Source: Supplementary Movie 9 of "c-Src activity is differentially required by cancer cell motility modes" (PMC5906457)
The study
The authors use drugs and Src variants in human BRAF V600E mutant melanoma A375 cells to test what Src activity does in different migration modes: on adhesive and non-adhesive glass, in collagen gels, and under tight confinement. Confined cells sit beneath a slab of PDMS held up by beads of about 3 µm.

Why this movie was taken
It shows a highly confined A375 cell expressing extra wild-type c-Src, to be compared with cells expressing EGFP alone or mutant forms of Src (constitutively active Y529F, inactive K295R). No drug is mentioned. Green is EGFP-tagged c-Src; red is FusionRed-F-tractin, which reports F-actin. Single panel, live fluorescence imaging (spinning disk confocal according to the methods), described as a central Z-section. The printed clock runs from 0 to 300 min over 151 frames, so about 2 min per frame. No scale bar is visible in the frames supplied.

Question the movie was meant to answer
Where are c-Src and F-actin in a confined cell overexpressing c-Src, and how do the cell's shape, its surface and its position change over 5 h?

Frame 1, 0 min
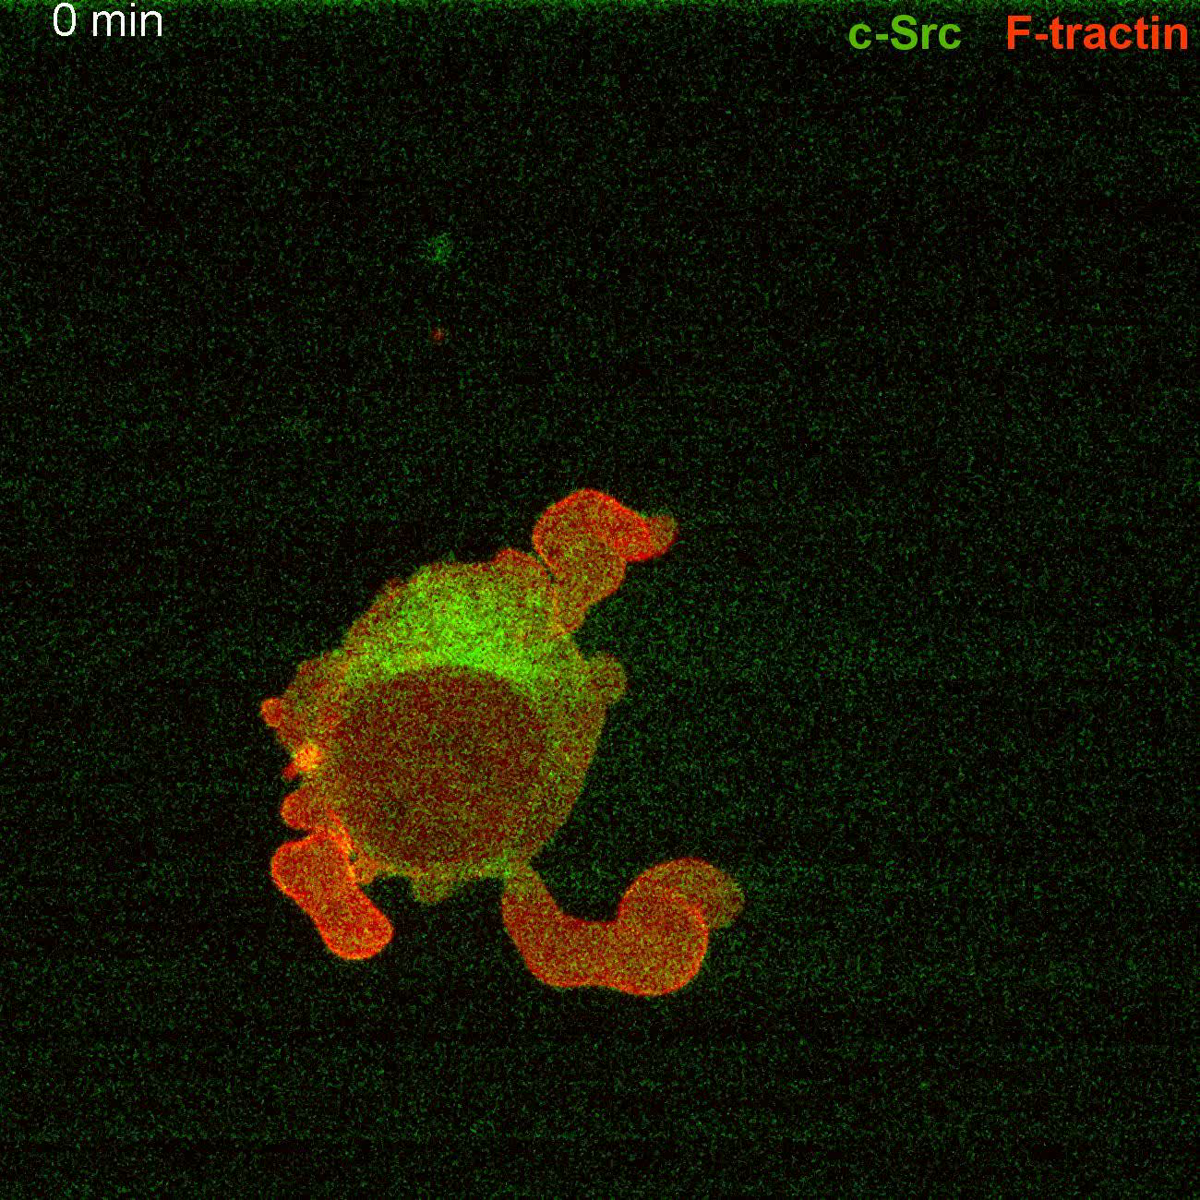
Squeezed under PDMS, this melanoma cell has little room to adhere and spread, so its surface is governed by the actomyosin cortex, the contractile actin shell beneath the plasma membrane. In confined cells generally, cortical tension pressurises the cytoplasm; where membrane detaches from cortex or the cortex breaks, it balloons out as a bleb. Actin then reassembles under the new membrane and can pull it back. In some confined cells, one large stable "leader bleb" drives fast, adhesion-independent migration. c-Src, a myristoylated kinase that shuttles between endosomal membranes and the plasma membrane, could alter this through its actin and adhesion substrates; the movie tests what extra wild-type Src does.

The cell is already blebbing, but without a single dominant leader: three long, lobed protrusions and several small blebs point in different directions. F-tractin rims most of the large lobes, so they have largely rebuilt a cortex. In the longest, an F-actin arc separates the older lobe from a fainter-rimmed terminal one, probably a former cortex left behind as a fresh bleb expanded past it. c-Src concentrates in cytoplasm capping one side of the large nucleus, probably on Golgi or recycling endosomes, and is much weaker in the blebs. One frame cannot show whether the cell is moving.

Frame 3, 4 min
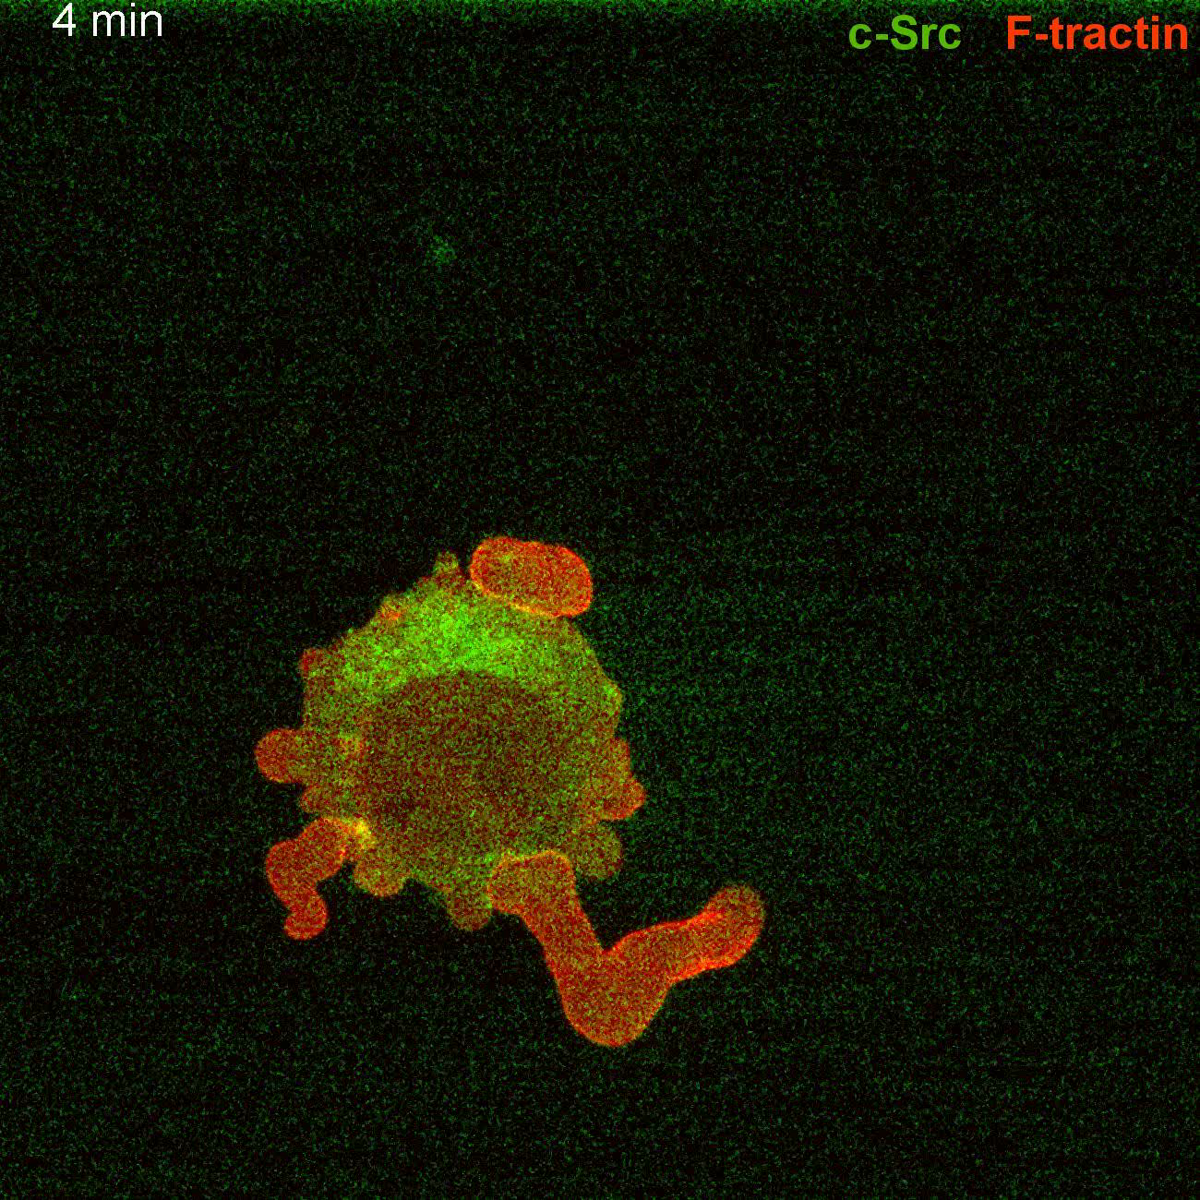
The cortex is breaking and rebuilding at many sites at once, so cell pressure is spent on competing blebs and the cell body barely moves. The side of the body that was smooth at 0 min now carries several small blebs. The longest protrusion folds into compact lobes by 2 min, then re-extends by 4 min with a faint-rimmed tip beyond an F-actin arc, which supports the earlier reading of new blebs budding past an older cortex. The protrusion beside the c-Src-rich cytoplasm shortens into a sausage lying against the body, with F-tractin all around it, as expected if a rebuilt, contractile cortex is drawing it in. Blebs typically grow and retract within a minute or two, so 2-min sampling probably misses whole cycles.

c-Src stays concentrated beside the nucleus and weak in most blebs, showing no obvious recruitment as they form. The small spot where it overlaps F-actin, near a protrusion base, is too isolated to interpret.

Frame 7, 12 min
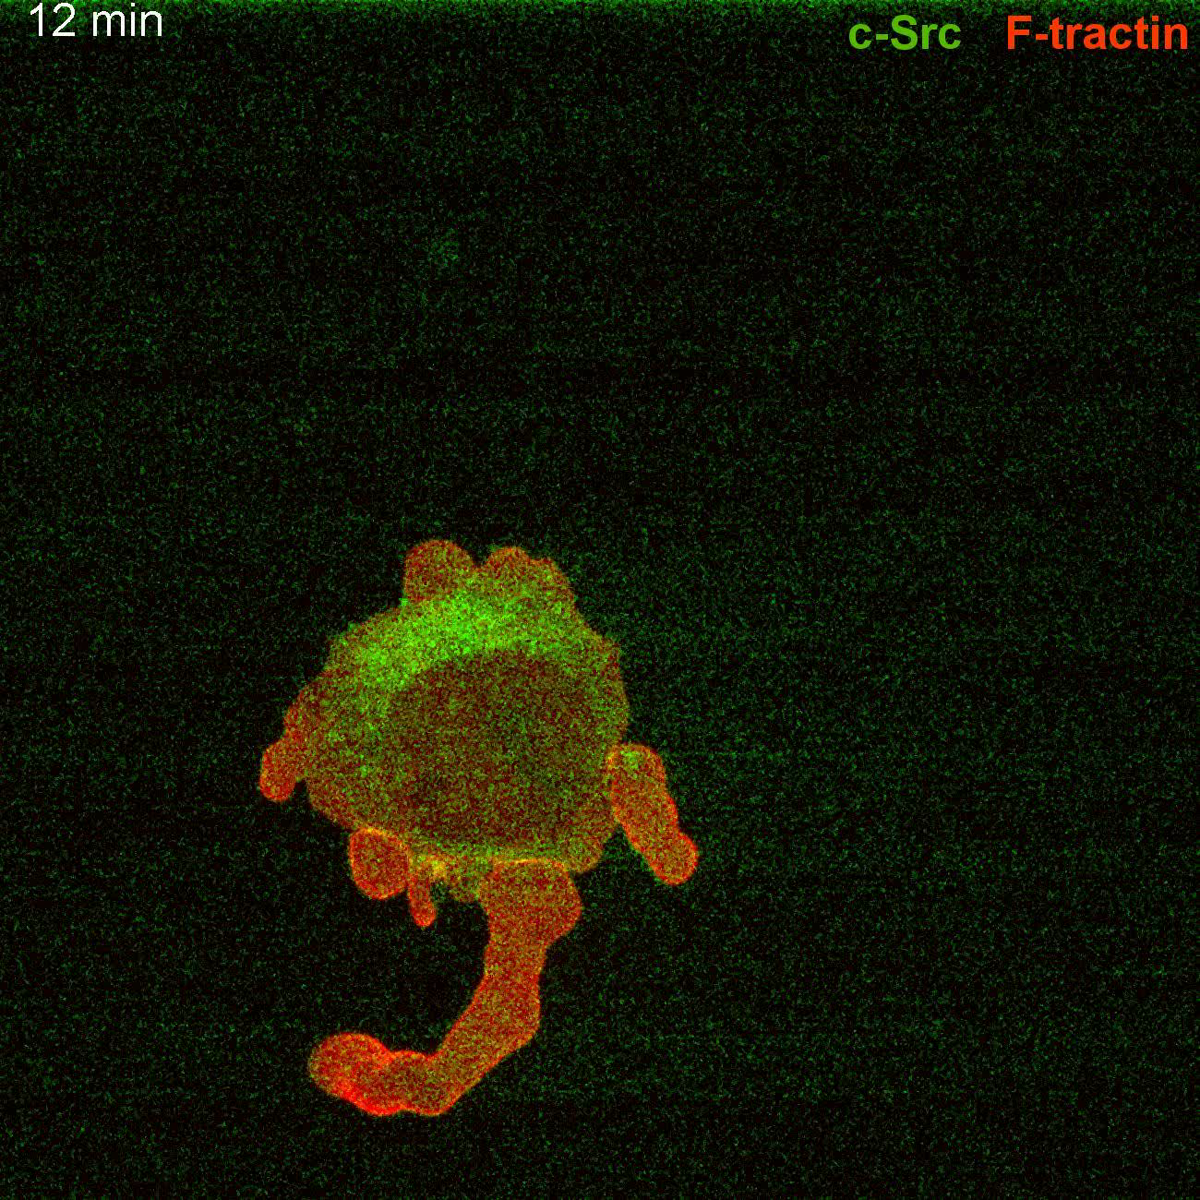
The cell keeps turning over blebs without converting them into travel. The protrusion beside the c-Src-rich cytoplasm is gone by 6 min, consistent with the earlier reading that its rebuilt cortex was pulling it in. On the flank, a faint-rimmed bleb at 10 min has become a narrow, F-actin-rimmed lobe by 12 min, so the cortex there probably reassembled within about 2 min.

The longest protrusion persists but swings round its base until its tip points back past the body, suggesting weak anchorage and uneven contraction or renewed tip budding. It does not yet behave like a leader bleb: F-actin is dense at its tip at 10 and 12 min, and the body barely moves. In other confined A375 cells, actin is reduced at the leader bleb's tip (PMC4522647). The F-actin seam across its base does not count against it, because leader blebs also have a narrow, myosin-rich neck there.

c-Src stays perinuclear. Its overlap with F-actin recurs near the shrinking protrusion's base, so it is more than a one-frame spot, though stacked membrane could explain it.

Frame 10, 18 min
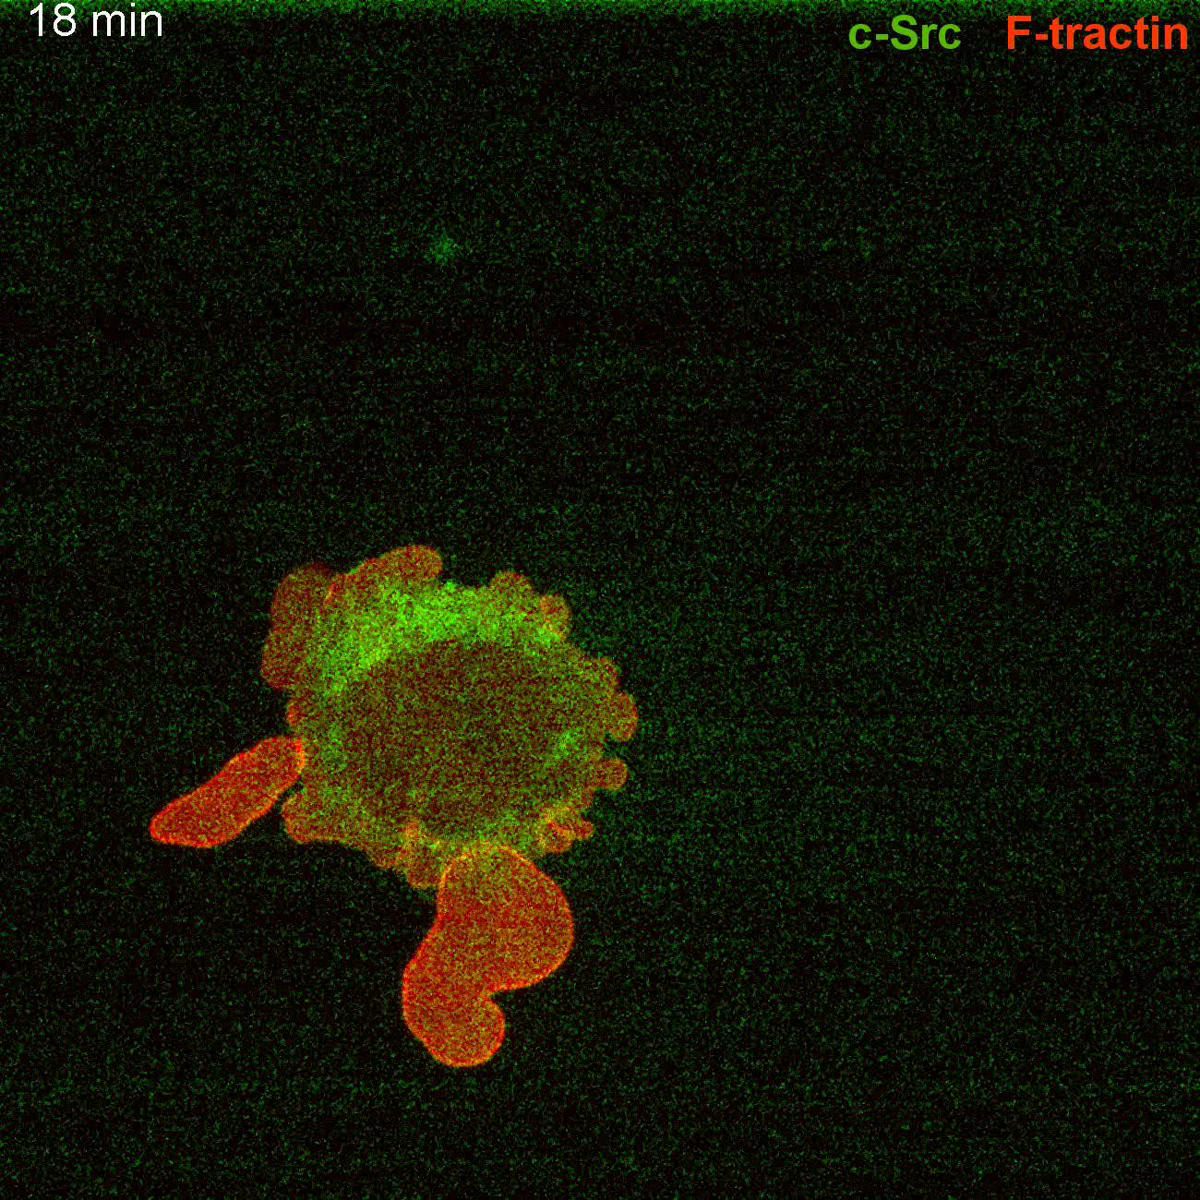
The cell keeps redistributing its pressurised cytoplasm among rival protrusions. The one on the flank opposite the newest shrinks to a stub with an F-actin seam at its base by 14 min, and only small blebs remain there by 16 min, as expected if its rebuilt cortex contracted. Between 16 and 18 min, a small F-actin-rimmed lobe across the body becomes a long sausage, already rimmed throughout. Cytoplasm squeezed from one bleb may help inflate others, but that link is a guess.

The longest protrusion shortens and swells into two broad lobes. Its F-actin-dense tip curls inward by 16 min and is no longer distinct at 18 min, so the tip cortex probably contracted and then thinned or spread while fluid moved toward the base. An F-actin arc still crosses that base. The body shifts by only about a tenth of its width, so the wider protrusion is not yet driving travel.

c-Src remains perinuclear, and neither the new sausage nor the faint-rimmed bleb beside the c-Src-rich cap is visibly enriched.

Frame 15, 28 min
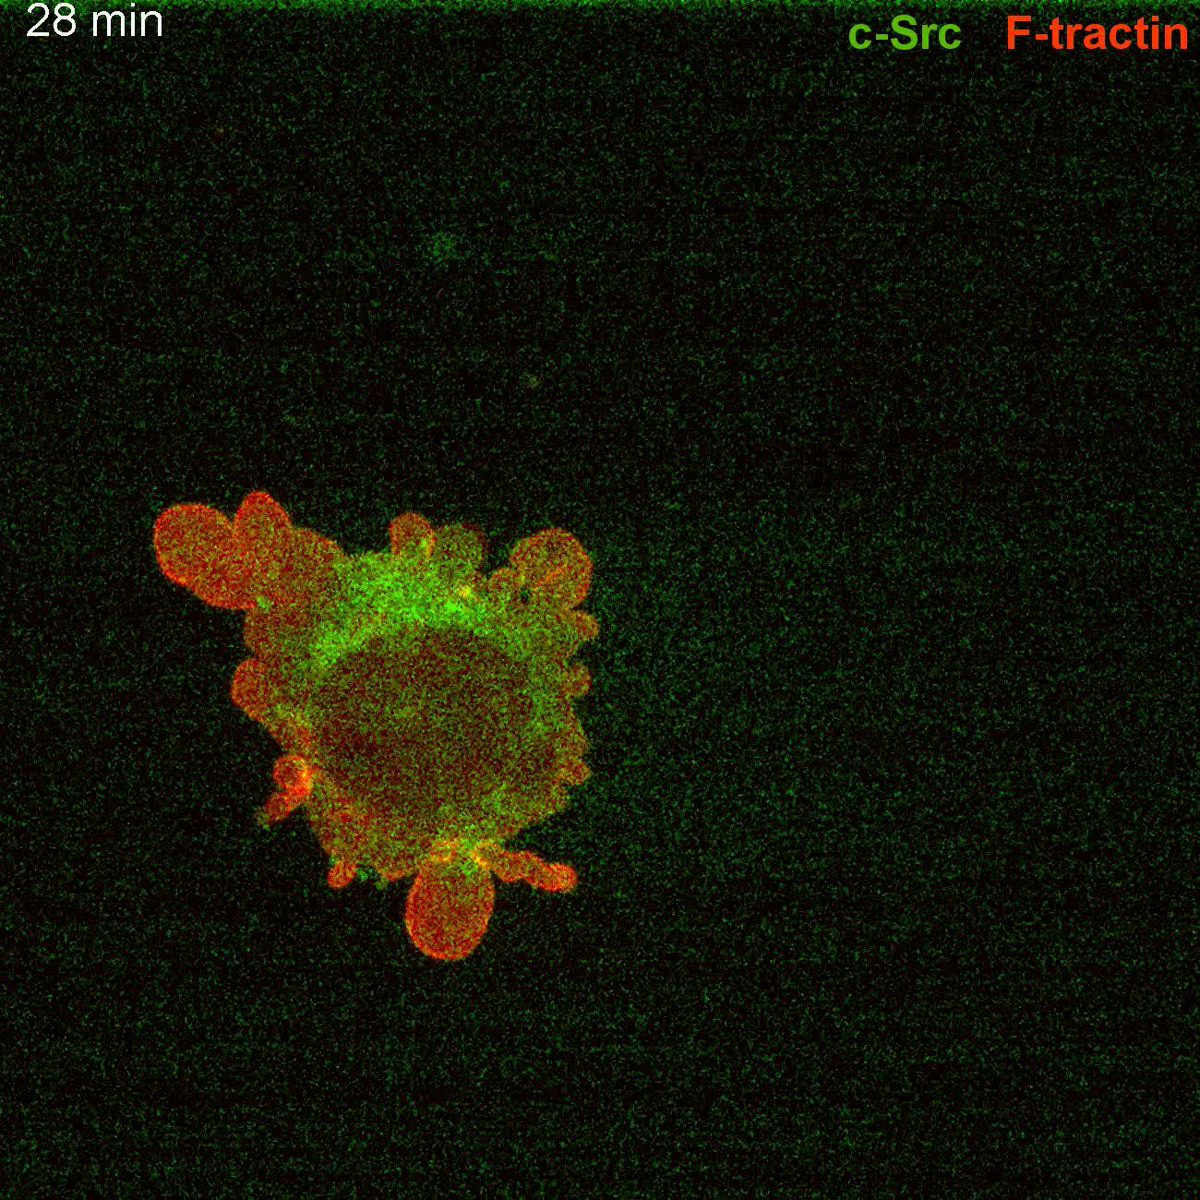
The cell is retracting its older protrusions while new blebs open elsewhere, so its direction of outgrowth keeps changing. The longest protrusion loses its bend, narrows to a single sausage by 26 min, and is a short round lobe by 28 min. The flank sausage pinches and curls, then crumples into a dense F-actin stub. Both remain F-actin-rimmed as they shrink, as expected if contraction of their rebuilt cortex drives cytoplasm back into the body.

On the c-Src-rich side, a thin process is extended at 22 min but only a short lobe remains there by 24 min. Between 26 and 28 min, a much larger lobed protrusion appears at one shoulder, with a smaller rounded bleb at the other. Its broad base could let cytoplasm flow in, but the body shows only a small shift, so it is not yet a leader bleb.

c-Src stays perinuclear. Its overlap with F-actin now appears at the bases of both shrinking protrusions, so it may mark contracting necks, though crowded or folded membrane remains possible.

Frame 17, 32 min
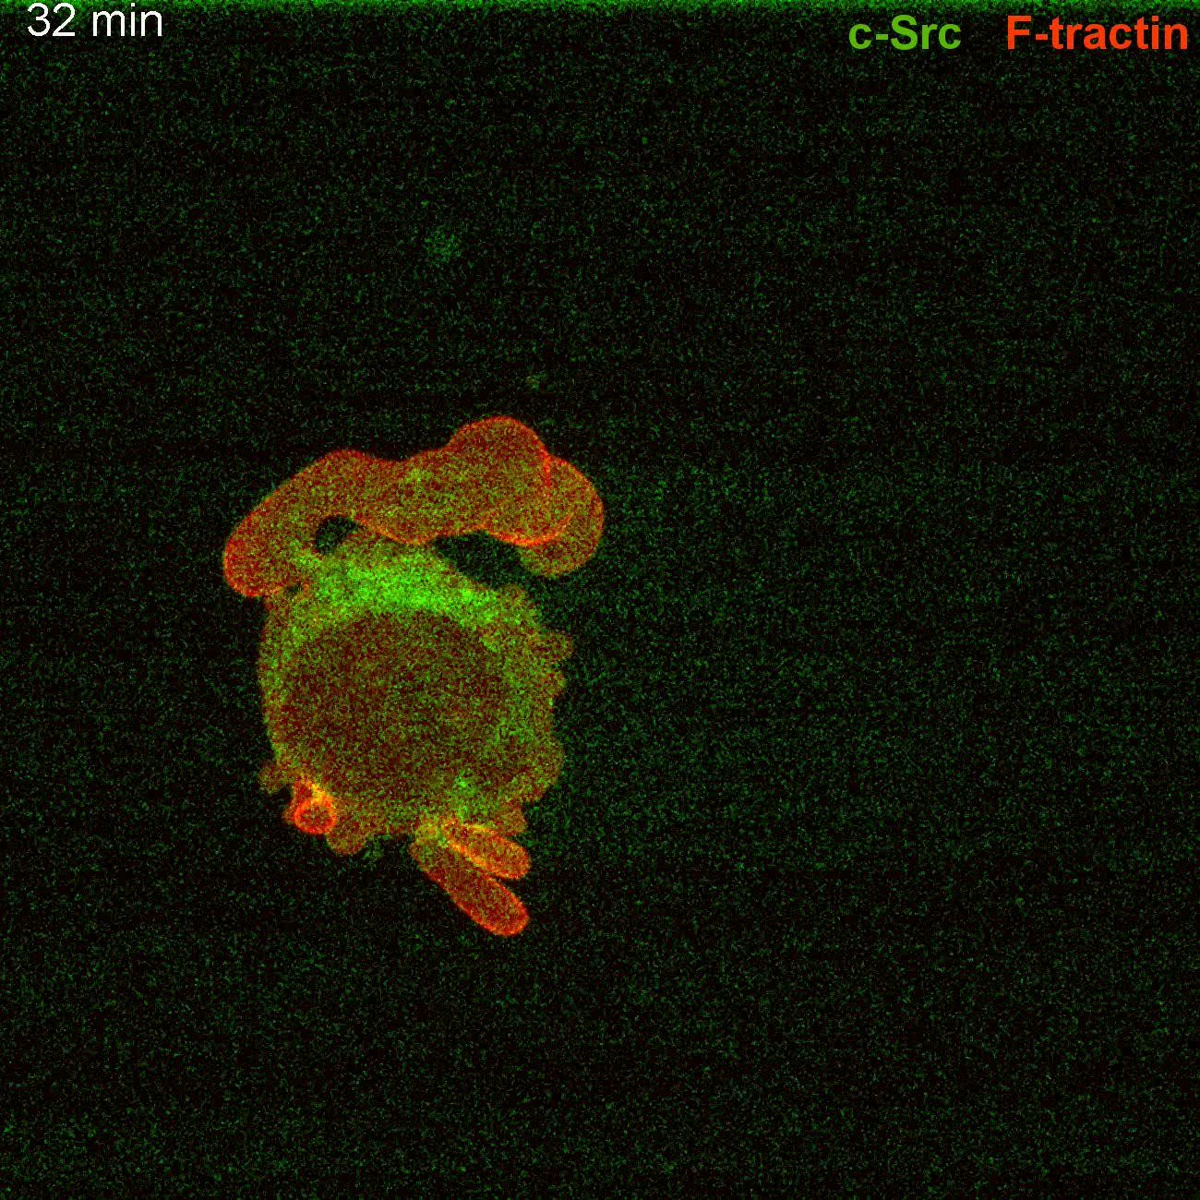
The cell has put much of its outflow into one protrusion, while most of the body surface quietens. The shoulder protrusion lengthens by 30 min into a swollen base and a narrower, curled chain of lobes. Meanwhile the opposite shoulder's large bleb and many small ones disappear, leaving a rounder, smoother and slightly smaller body. A large outlet probably relieves pressure and takes in cytoplasm from the retracting blebs, although flow itself is not visible.

By 32 min the basal swelling has narrowed and the distal part lies across the c-Src-rich side, bent rather than pulling the cell along. F-actin rims most of it, and an arc near the tip separates a fainter-rimmed terminal lobe, again consistent with renewed budding past an older cortex. The nucleus shifts only slightly, so this is still not a working leader bleb.

Opposite, the round lobe collapses into a thin, folded process, then refills as a sausage, so retraction is reversible. c-Src remains perinuclear, without clear enrichment along the new protrusion; its F-actin overlap persists at the older protrusions' bases.

